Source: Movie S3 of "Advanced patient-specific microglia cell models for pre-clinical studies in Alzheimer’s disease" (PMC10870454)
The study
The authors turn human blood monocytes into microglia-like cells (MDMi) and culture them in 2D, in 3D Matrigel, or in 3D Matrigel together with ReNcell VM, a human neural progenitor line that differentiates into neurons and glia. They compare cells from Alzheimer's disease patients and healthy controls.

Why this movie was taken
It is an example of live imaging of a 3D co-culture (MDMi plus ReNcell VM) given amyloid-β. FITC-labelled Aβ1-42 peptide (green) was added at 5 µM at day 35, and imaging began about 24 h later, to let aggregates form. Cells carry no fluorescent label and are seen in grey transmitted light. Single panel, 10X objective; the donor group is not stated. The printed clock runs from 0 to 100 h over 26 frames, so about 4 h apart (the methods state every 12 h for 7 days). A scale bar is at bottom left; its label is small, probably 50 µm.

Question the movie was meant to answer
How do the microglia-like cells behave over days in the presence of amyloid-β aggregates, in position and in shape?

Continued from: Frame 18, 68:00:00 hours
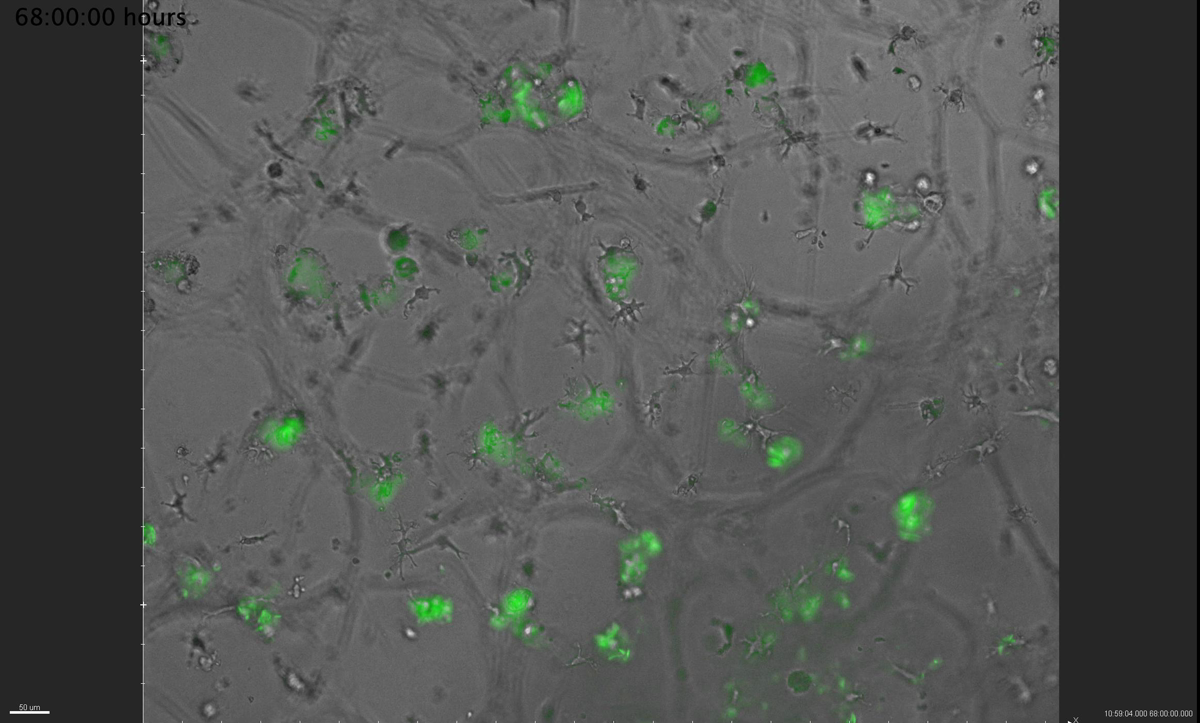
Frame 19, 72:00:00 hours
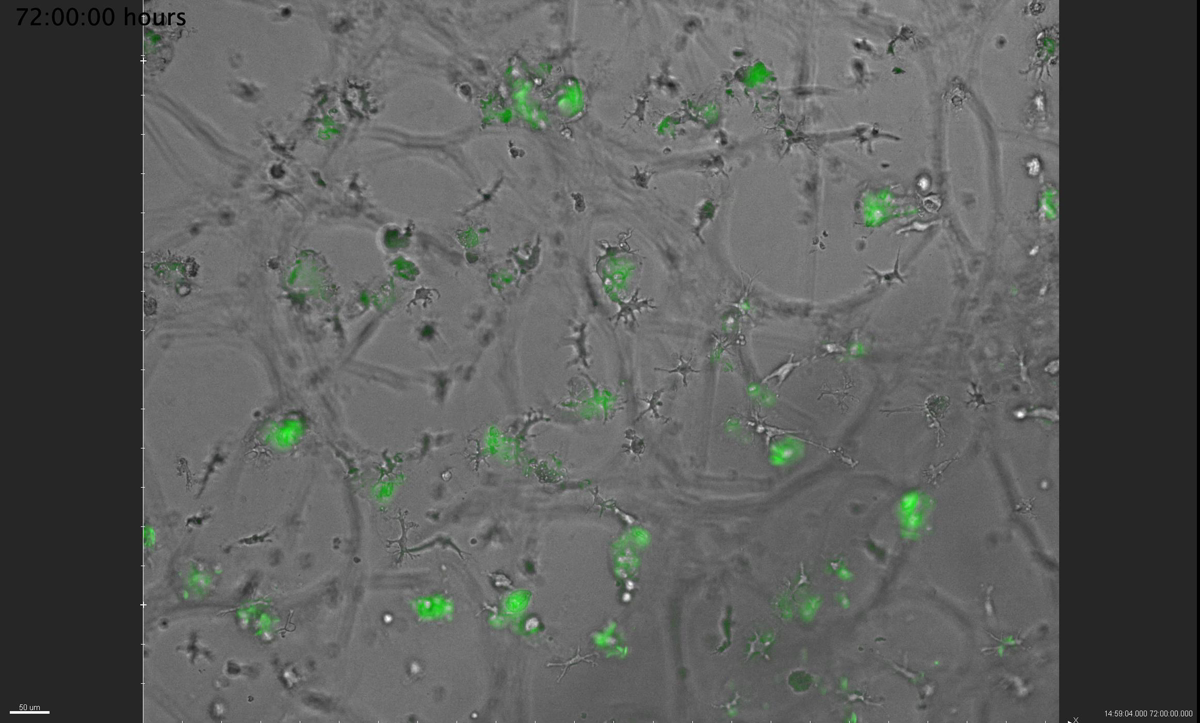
The presumed MDMi are extending arms again around amyloid. The FITC-positive body right of centre is foamy and granular at 72 h, keeps its thin process and sends a new branched arm downward, which suggests a living, vacuole-filled phagocyte. Its FITC signal is dimmer. Digestion could cause that, and FITC also fades in acidic lysosomes, but deposits across the field look weaker in the same step, so imaging probably contributes.

Among the three deposits that moved together, the upward shift has stopped. The cell there now meets a long process running past the brightest deposit to a small branched body, while a slender cell nearby links toward the neighbouring Aβ. These could be search or anchoring arms, though who owns them is unclear.

At the large deposit beside the clear, rounded cells, a slender cell lies along the Aβ below the round bodies, so re-spreading or arrival is plausible. Large deposits persist.

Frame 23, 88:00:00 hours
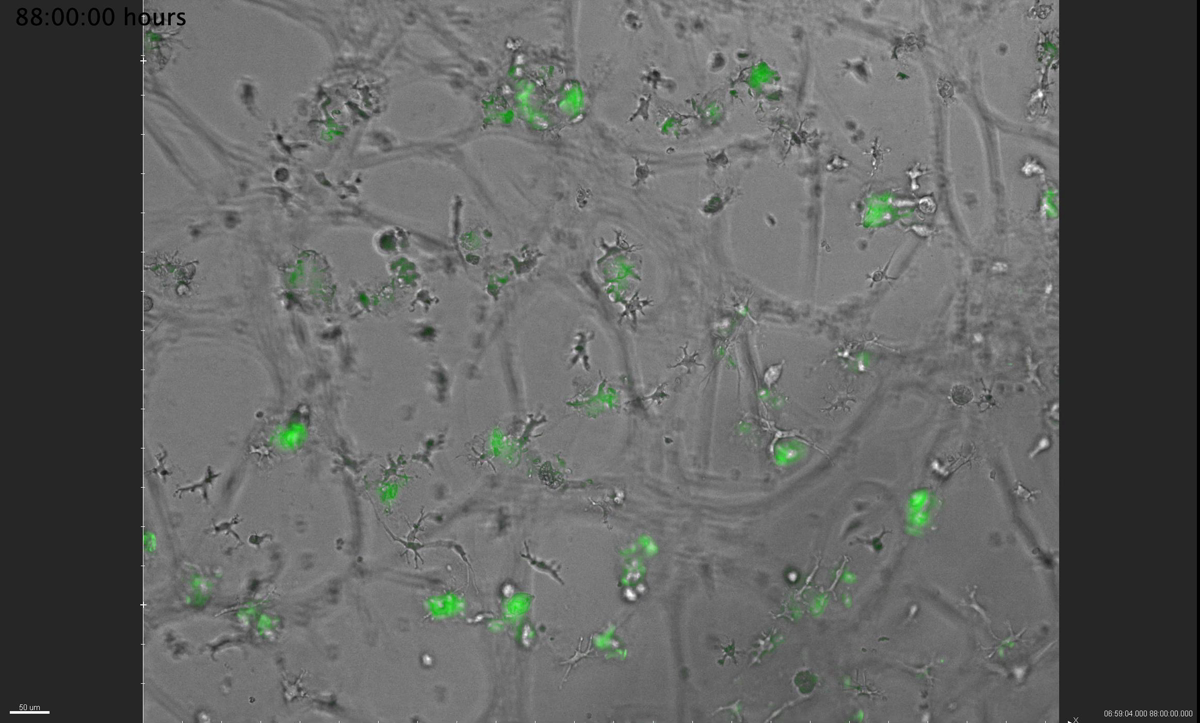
Two kinds of short-range engagement with Aβ now stand out: presumed MDMi gather onto deposits, and one deposit is slowly displaced. Near the right side, a spiny cell beside a small deposit elongates toward it between 80 and 84 h and spreads arms over its edge by 88 h. Between the two large deposits near the lower centre, a slender process appears by 80 h while the left deposit creeps roughly 15 µm toward its steady neighbour, consistent with actomyosin traction through adhesions, although local gel strain could contribute.

At the large deposit beside the clear, rounded cells, the refractile round body above gives way to a branched cell by 88 h. If it is the same cell, its rounding was a reversible, living state.

The foamy cell withdraws its arms by 80 h and stays round, so whether it is a resting phagocyte or a failing cell is open; its stellate neighbour now nearly touches it. Its FITC fades, but signal across the field also drops, so digestion is unproven. Large deposits persist.

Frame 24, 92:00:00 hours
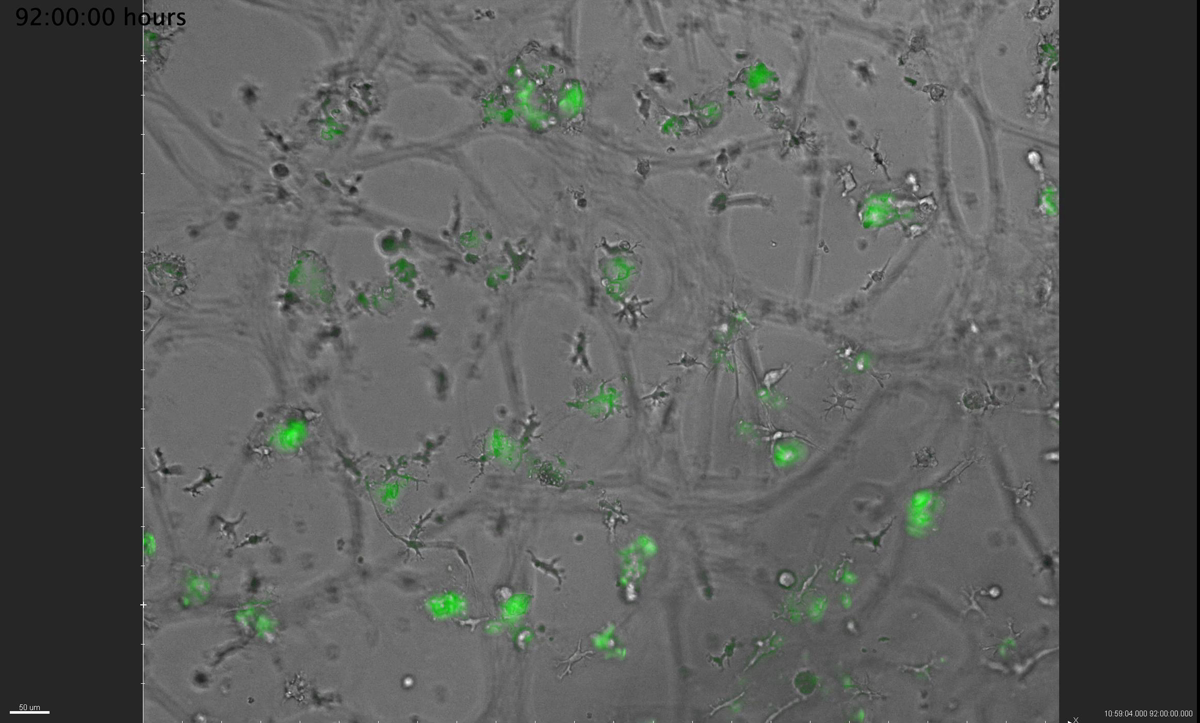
The presumed MDMi stay spread over several Aβ deposits, a closer engagement than probing. Near the centre, the branched cell capping a deposit remains on its upper edge, while the stellate cell below keeps its arms. On the left, the dark body capping a bright deposit broadens into a fringe along its upper edge. Receptor-anchored actin sheets probably spread around aggregates too big to swallow, although a focal shift could also expose such a fringe. At the left edge, a spiny, granular cell becomes more compact around Aβ that already lay within its outline, so binding or uptake must have come earlier and cannot be dated to this step.

At the large deposit beside the clear, rounded cells, the branched cell seen at 88 h is compact and bright again. Rounding and spreading within 4 h is more like a living cell changing shape than a dying one, if it is one cell.

The foamy body has shifted toward its stellate neighbour, and the two no longer separate clearly. Renewed arms or engulfment could both explain this, so its fate stays open.

The displaced lower deposit shows no further clear movement, so traction there has paused. Large deposits persist, making this containment rather than proven clearance.

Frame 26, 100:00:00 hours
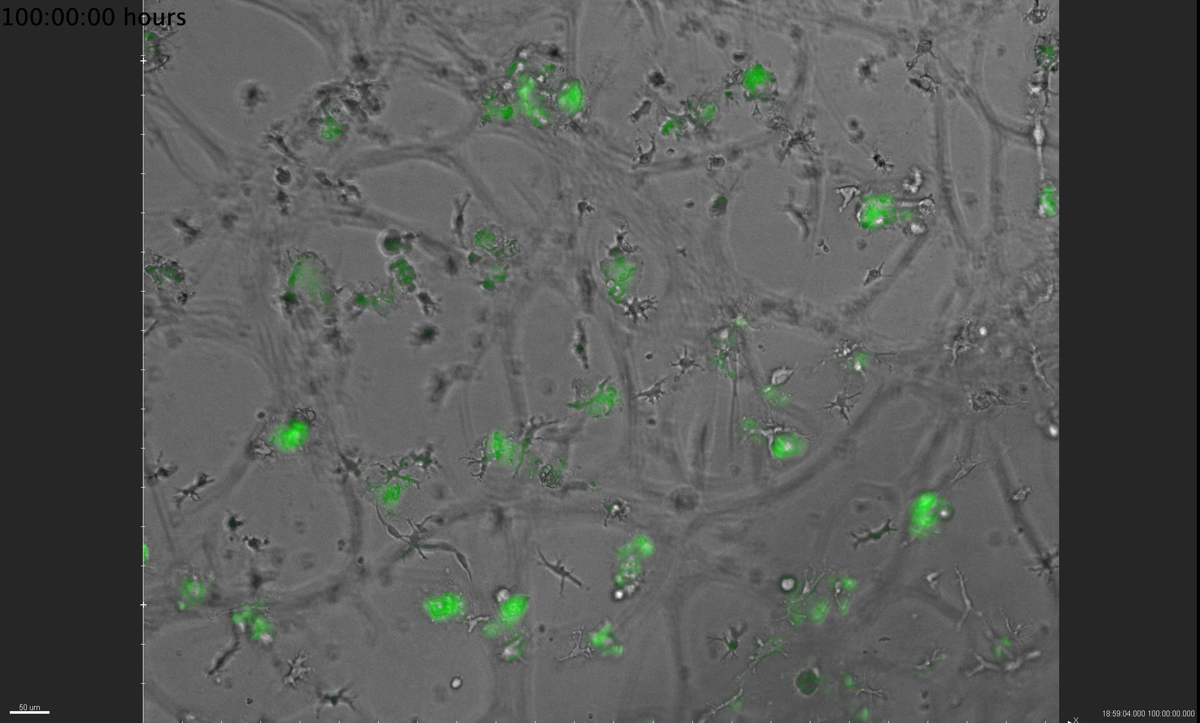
The presumed MDMi end the movie still gathering around nearby amyloid. Left of centre, the granular, Aβ-bearing body moves roughly 15 µm toward the branched cell beside it, mostly by 96 h. By 96 h that branched cell no longer stands apart, and a granular margin rims the Aβ on the near side. The simplest reading is that a cell carries its bound or internal Aβ along as it crawls, although a neighbour pulling on it, or the two cells joining, would look similar. At the large deposit beside the clear, rounded cells, a small branched cell again lies close to its edge. Toward the lower right, a cell extends a long process near a small deposit, so probing continues too.

The foamy body and its neighbour now form a flatter, granular shape with arms. At least one is probably alive, but engulfment remains unresolved.

Large deposits remain after 100 h. In this movie, the cells remain motile, change shape reversibly and engage Aβ over short distances. That suggests local containment, with some possible uptake, rather than field-wide recruitment or demonstrated clearance.

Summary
The presumed MDMi (unlabelled, identified by shape) crawl through Matrigel, repeatedly extending and retracting arms, probably through actin remodelling, and act on nearby Aβ. During the first 12 h they mainly probe locally, and changes in arm length reverse within hours. By 20 h one elongated cell has reached a deposit, and between 24 and 36 h others travel to faint Aβ and spread beside it. Between 20 and 52 h a bright deposit creeps about 25 µm toward a radial cell whose arms reach it. Between 40 and 80 h cells alternate between compact and branched forms; one compact, FITC-positive body regrows arms, then rounds again, and its fate stays open. After 64 h a group of deposits shifts together, and from 84 h cells spread over or cap several aggregates.

Aβ signal brightens at nearly all deposits together, steeply in the first 8 h and in steps at 20 and 60 h, then fluctuates after about 70 h. Continued aggregation may add to this, but such synchrony points to focus or imaging. FITC also shows only where it outshines the transmitted image, so a dimming field makes haze look like new signal. The blurred ReNcell cables look denser by 100 h, which may be growth or focal drift. Large deposits persist throughout, so containment fits better than clearance.

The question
Partly answered. In position, the presumed MDMi stay motile and some close short distances to Aβ (20 and 32 h, again at 88 h), but many remain apart and no field-wide recruitment appears. In shape, they switch between slender, radial and compact forms (0–20 h, and 56–92 h at deposits), and some spread over aggregates late (88–92 h). Without a microglial label or depth information, uptake cannot be separated from surface binding, a known limit of Aβ tagged with ordinary dyes (PMC8372545), and cell identity is uncertain across 4 h gaps. Without an Aβ-free control, these behaviours cannot be attributed to amyloid. The donor group is unstated, so patient and control cells cannot be compared.

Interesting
1. Deposits move far over time, in different directions. By 100 h the uppermost large one has shifted roughly 55 µm, just over half of it by 20 h and about four fifths by 36 h; one on the right moves about 40 µm outward and one on the left about 30 µm downward. Stage drift alone is unlikely; cell traction is plausible, gel or cable strain equally so. Test with embedded beads, cultures lacking MDMi, and blebbistatin.

2. Dim, even FITC over dark, round bodies is a poor sign of uptake or death here. One such body at the lower right looks unlabelled at 0 h and stained from 60 h, but its FITC level matches the haze over other dark features nearby. The foamy body right of centre and the rounded bodies on the left do exceed nearby dark features, so some peptide, or autofluorescence, is probably there. High confidence in the first point, moderate in the second. Test with separate channels, a death dye and a pH-sensitive Aβ label.

3. Aβ gathers around the large radial cell right of centre: two deposits about 120 µm apart at the start lie about 75 µm apart by 52 h, as its arms reach the brighter one. Elsewhere, the large deposit beside the clear, rounded cells grows brighter but not smaller, so it does not show packing. In mice, microglia compact late plaques without lowering total Aβ (PMC11621353). Moderate confidence in gathering, low in its cause. Test with confocal stacks, TREM2 blockade and Aβ without MDMi.

